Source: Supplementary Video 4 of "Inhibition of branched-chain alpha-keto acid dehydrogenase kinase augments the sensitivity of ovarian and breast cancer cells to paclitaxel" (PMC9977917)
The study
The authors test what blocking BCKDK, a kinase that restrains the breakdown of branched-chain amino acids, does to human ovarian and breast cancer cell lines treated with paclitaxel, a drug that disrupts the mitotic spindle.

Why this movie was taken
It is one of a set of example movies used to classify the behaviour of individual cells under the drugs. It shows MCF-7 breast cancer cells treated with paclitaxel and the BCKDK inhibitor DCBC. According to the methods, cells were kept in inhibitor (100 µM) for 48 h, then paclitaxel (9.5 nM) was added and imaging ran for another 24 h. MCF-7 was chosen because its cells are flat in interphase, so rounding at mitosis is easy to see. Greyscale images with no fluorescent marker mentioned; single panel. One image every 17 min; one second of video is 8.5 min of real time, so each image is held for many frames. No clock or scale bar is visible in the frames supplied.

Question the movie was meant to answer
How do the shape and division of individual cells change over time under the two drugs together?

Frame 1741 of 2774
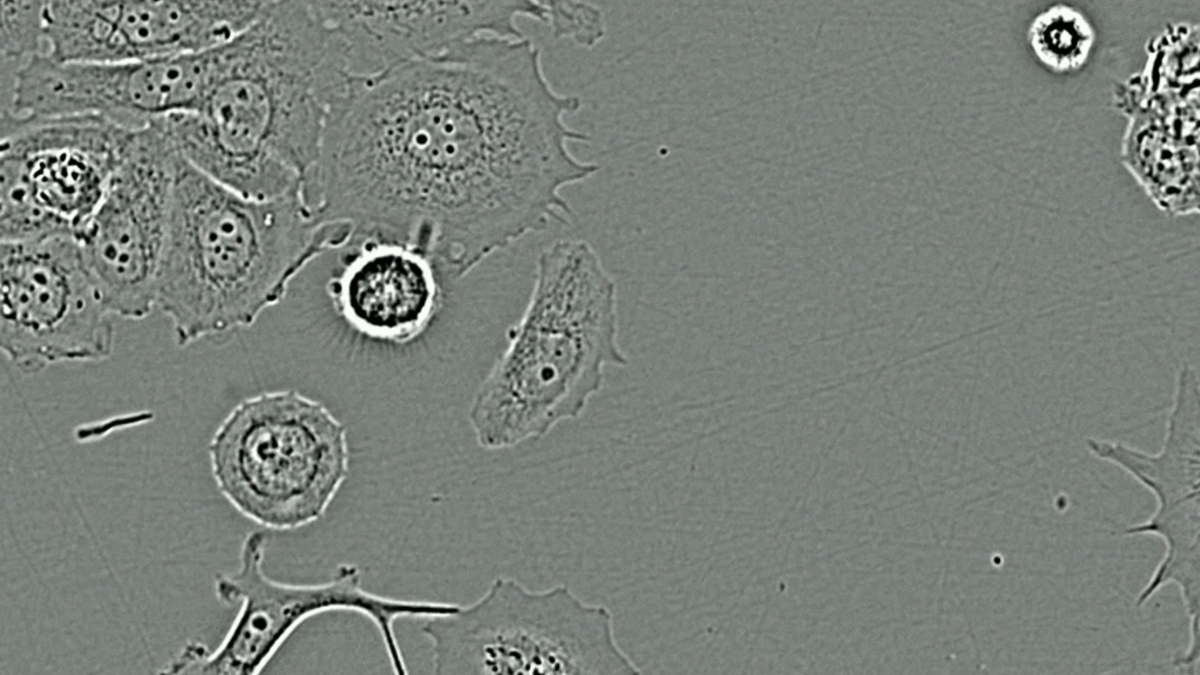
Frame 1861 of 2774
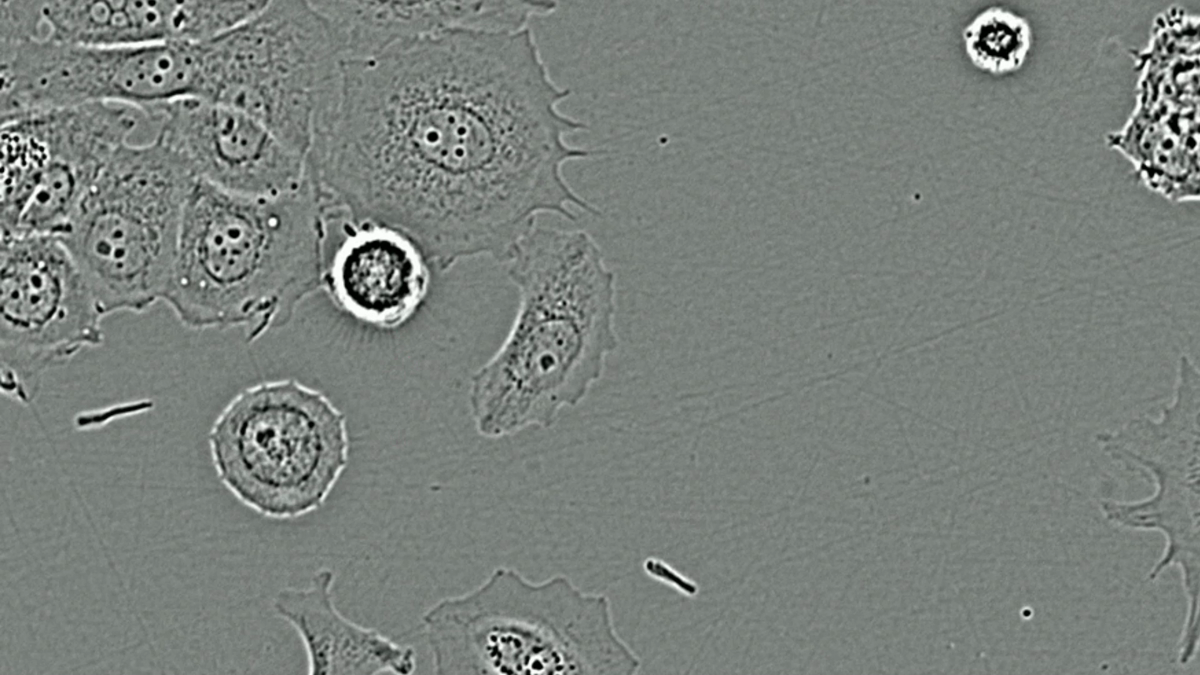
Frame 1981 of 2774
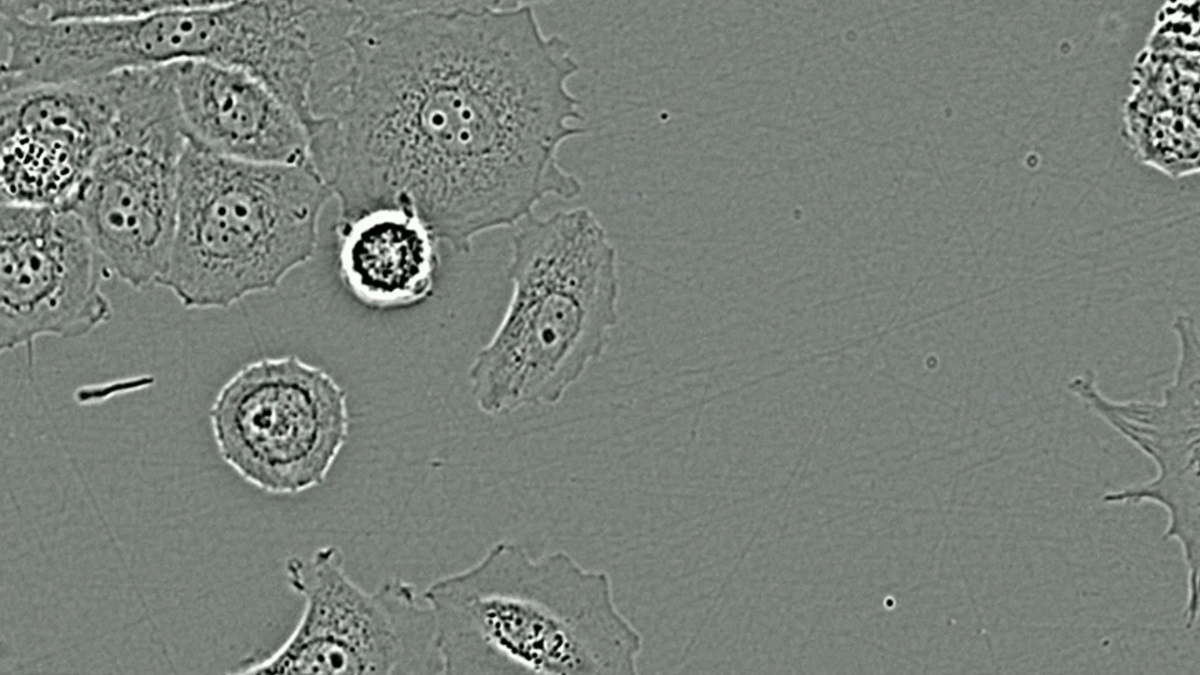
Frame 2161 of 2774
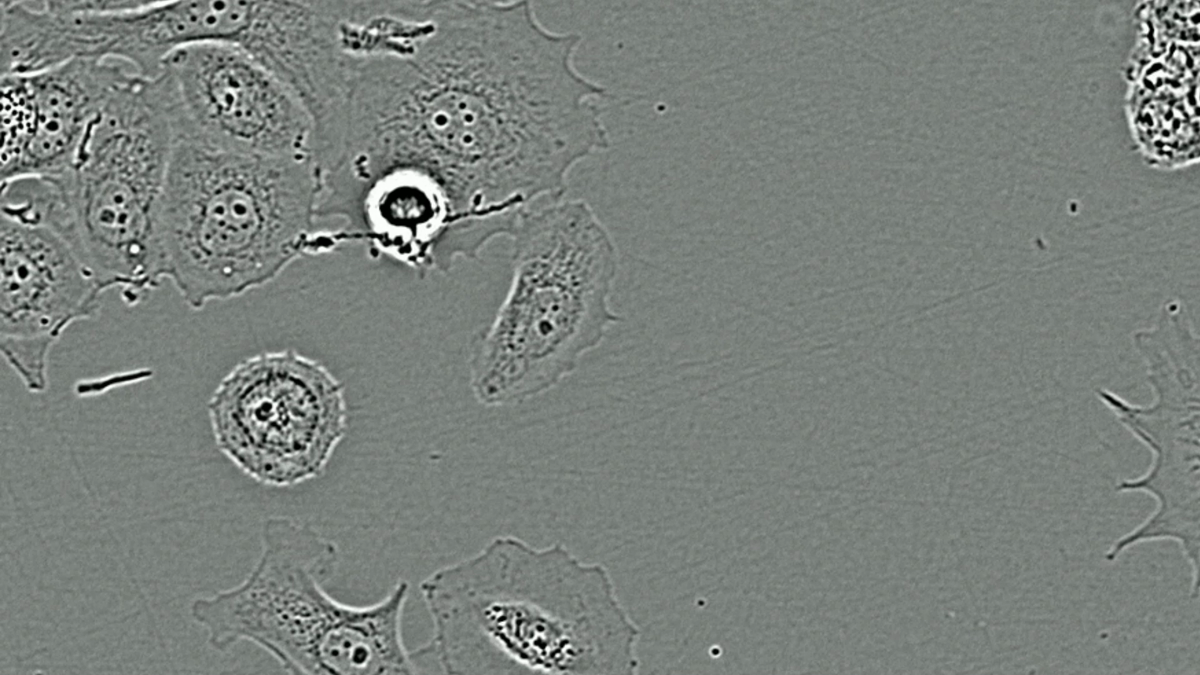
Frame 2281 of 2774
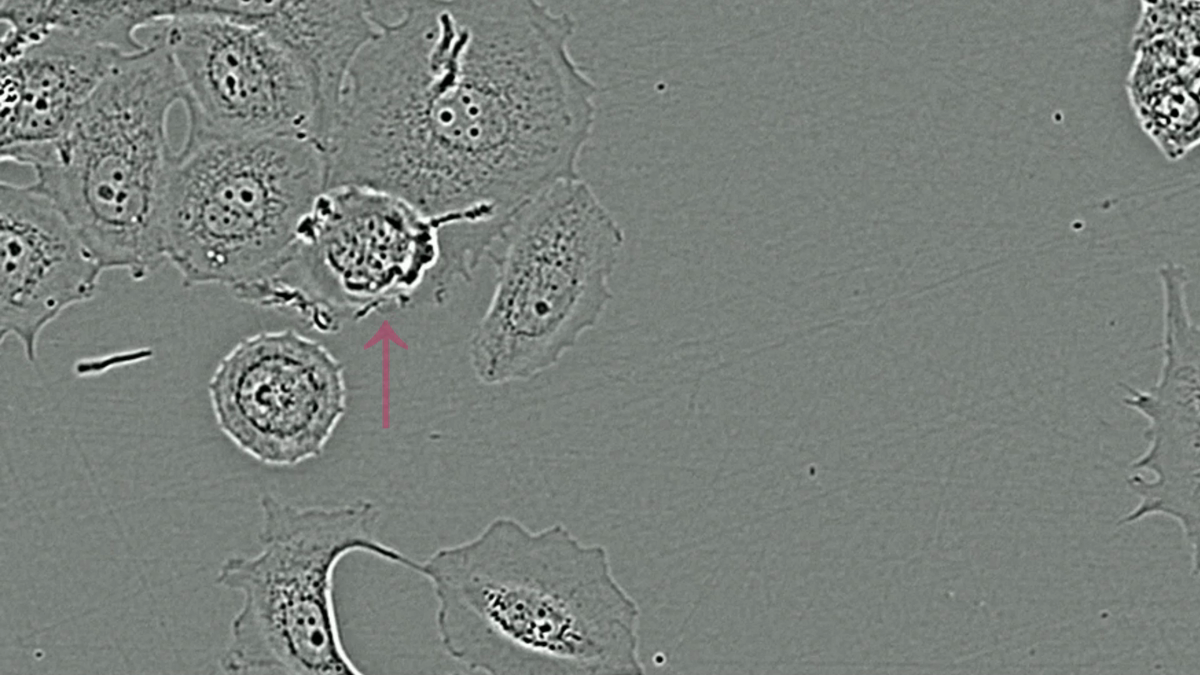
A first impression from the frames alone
Death-like lobing and shrinkage reverse into respreading. Seen: the tense round cell becomes lobed with folded dark contents (2130), then a small thick-rimmed sphere with a condensed core and beaded strands (2161). By 2281 it is broad and ruffling, and it later has an interphase nucleus. Inference: this could be an aborted multipolar cleavage. It could also be a sublethal apoptotic-type volume loss that reverses (anastasis-like). MCF-7 cells are known to lack functional caspase-3, which could make incomplete death execution easier. Plain mitotic slippage does not by itself predict a lobed and then compact stage. A change in cell height or focus could exaggerate the shrinkage.

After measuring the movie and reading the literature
Arrested cell lobes, then reflattens: perhaps failed division
One drug-treated breast cancer cell that had rounded up to divide became lobed, looked more compact for one image, and then flattened again as a single cell, which fits a failed division somewhat better than recovery from the start of death, though no test in the movie can settle it.

The arrowed MCF-7 cell, one cell in one movie, rounds up, stays round for about 100 minutes, becomes lobed, looks compact, and flattens again as one cell. The movie holds each image for about 60 frames, so the lobed and compact stages are one 17-minute image each.

The tests that would decide the cause (chromosome, furrow and caspase markers, volume, faster sampling) cannot be made here. One test I could make went against my simplest reading. The lobing is firm: outline solidity falls from 0.95 to 0.89 and returns. The size change is mixed. The footprint with its halo is almost unchanged from the image before, or 9-17% smaller at a stricter threshold. The closed dark interior shrinks by about 56% and then returns. In three normally dividing cells the total dark interior fell 45%, 10% and 6% at furrowing, and the 45% came from a broken mask. So normal furrowing does not reproduce the fall cleanly. One new daughter does enclose 42-48% of its mother's dark area, near the 44% seen here, but no equal partner is visible; there is only a stem and a small clump.

I still favour abnormal mitotic exit with an aborted attempt at cytokinesis, at about 55%. The body is two-part and then two-tier before one cell spreads, and its nucleus is indented with more, smaller nucleoli, though normal daughters also hold several. In the paper's own reversed-cytokinesis example, the one arrowed cell passes through lobes, joined bodies and one ruffled cell. It took hours, however, and ended rounded and granular. A cell in the paclitaxel-only movie also lobed and ended granular, with uncertain identity. Lasting recovery after lobing was thus seen only in the present cell.

Slippage with strong blebbing (about 30%) cannot be separated from this. Reversed apoptosis (about 9%) is possible: such recoveries are documented, but after washout. Here no bodies are shed and the start is mitotic; the lysis movie, in another line, shows scattering fragments. Caspase data in the paper are population averages.

The paper files this movie as flattening without division and plots reversed cytokinesis separately. The fate maps I opened show no lobed state; S12 and S20 were not opened. Failed cytokinesis is already reported in the source paper and, after heat stress, in MCF-7. What is left is one intermediate in one cell and a doubt about its class. The score is low.

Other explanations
1. Mitotic slippage with strong exit blebbing and no furrow, about 30%. For: the authors' class; single cell afterwards; indented nucleus; lack of an equal second body at 2161. Against: large lobes and a stem. Untested without a cortex marker.
2. Sublethal apoptotic-type contraction that reverses (anastasis-like), about 9%. For: one image of compaction with the dark interior down about 56% and no clean control that reproduces it; apoptotic features can form in 10-15 min; the drug pair raises population caspase-3/7 activity and death in MCF-7; the two similar cells in MOESM7 and MOESM3 ended granular, so lobing in this setting may accompany dying. Against: no shed bodies, little footprint loss, mitotic start, recovery with no washout described, whereas recoveries in the review followed washout; MOESM14 death is scattering fragmentation (different cell line). No caspase marker. MCF-7 lacking caspase-3 is established knowledge, not tested.
3. Height or focus alone, about 5%. It could account for part of the compact look; neighbour contrast is steady, a weak proxy. It does not explain lobing.
4. Splice, repeat or tracking error, about 1%: changes are regular and neighbours continuous.

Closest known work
Nearest: PMC9977917 (the source, opened by keyword passages): same cells and drugs, reports cells that start cytokinesis and revert to one cell. Differs only in filing this example as flattening without division. Left as new: one lobed/compact intermediate in one cell, and the doubt about its class.
PMC6721694 (opened by keyword passages): live imaging of MCF-7 after heat stress with slippage, cytokinesis failure and multipolar division; same line and kinds of outcome, different stress.
PMC6170572 (opened by keyword passages): review of reversal after shrinkage and blebbing; there the stimulus was washed out, here no washout is described.
Search results only, not opened: PMC10602348 and PMC11203710 (paclitaxel and related drugs, multipolar spindles); PMC4891019 (cytokinesis regression after chrysotile); PMC4444126 (blebbing at metaphase exit under tumour treating fields).

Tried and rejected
Saturation-mask outline: failed on most images, discarded. Halo-threshold outline: works while round, picks only a ridge at 2281-2341, so no areas quoted there. Dark-interior total: unreliable where the mask breaks (target 2101; neighbour 781 and 841; MOESM5 731 and 791), so my earlier argument that normal furrowing also halves it is withdrawn: 1 of 3 cells, and that one with a broken mask. Neighbour contrast as focus check: no abnormal value, weak proxy. Nucleolus counts: by eye, and normal daughters also hold several, so weak. MOESM3 cell: it buds, lobes, becomes two nearby bodies, then one granular body; whether one cell was followed throughout is uncertain, so I no longer use it as proof that the sequence occurs with paclitaxel alone. MOESM14 and MOESM11 are MDA-MB-468, only indirect comparisons.

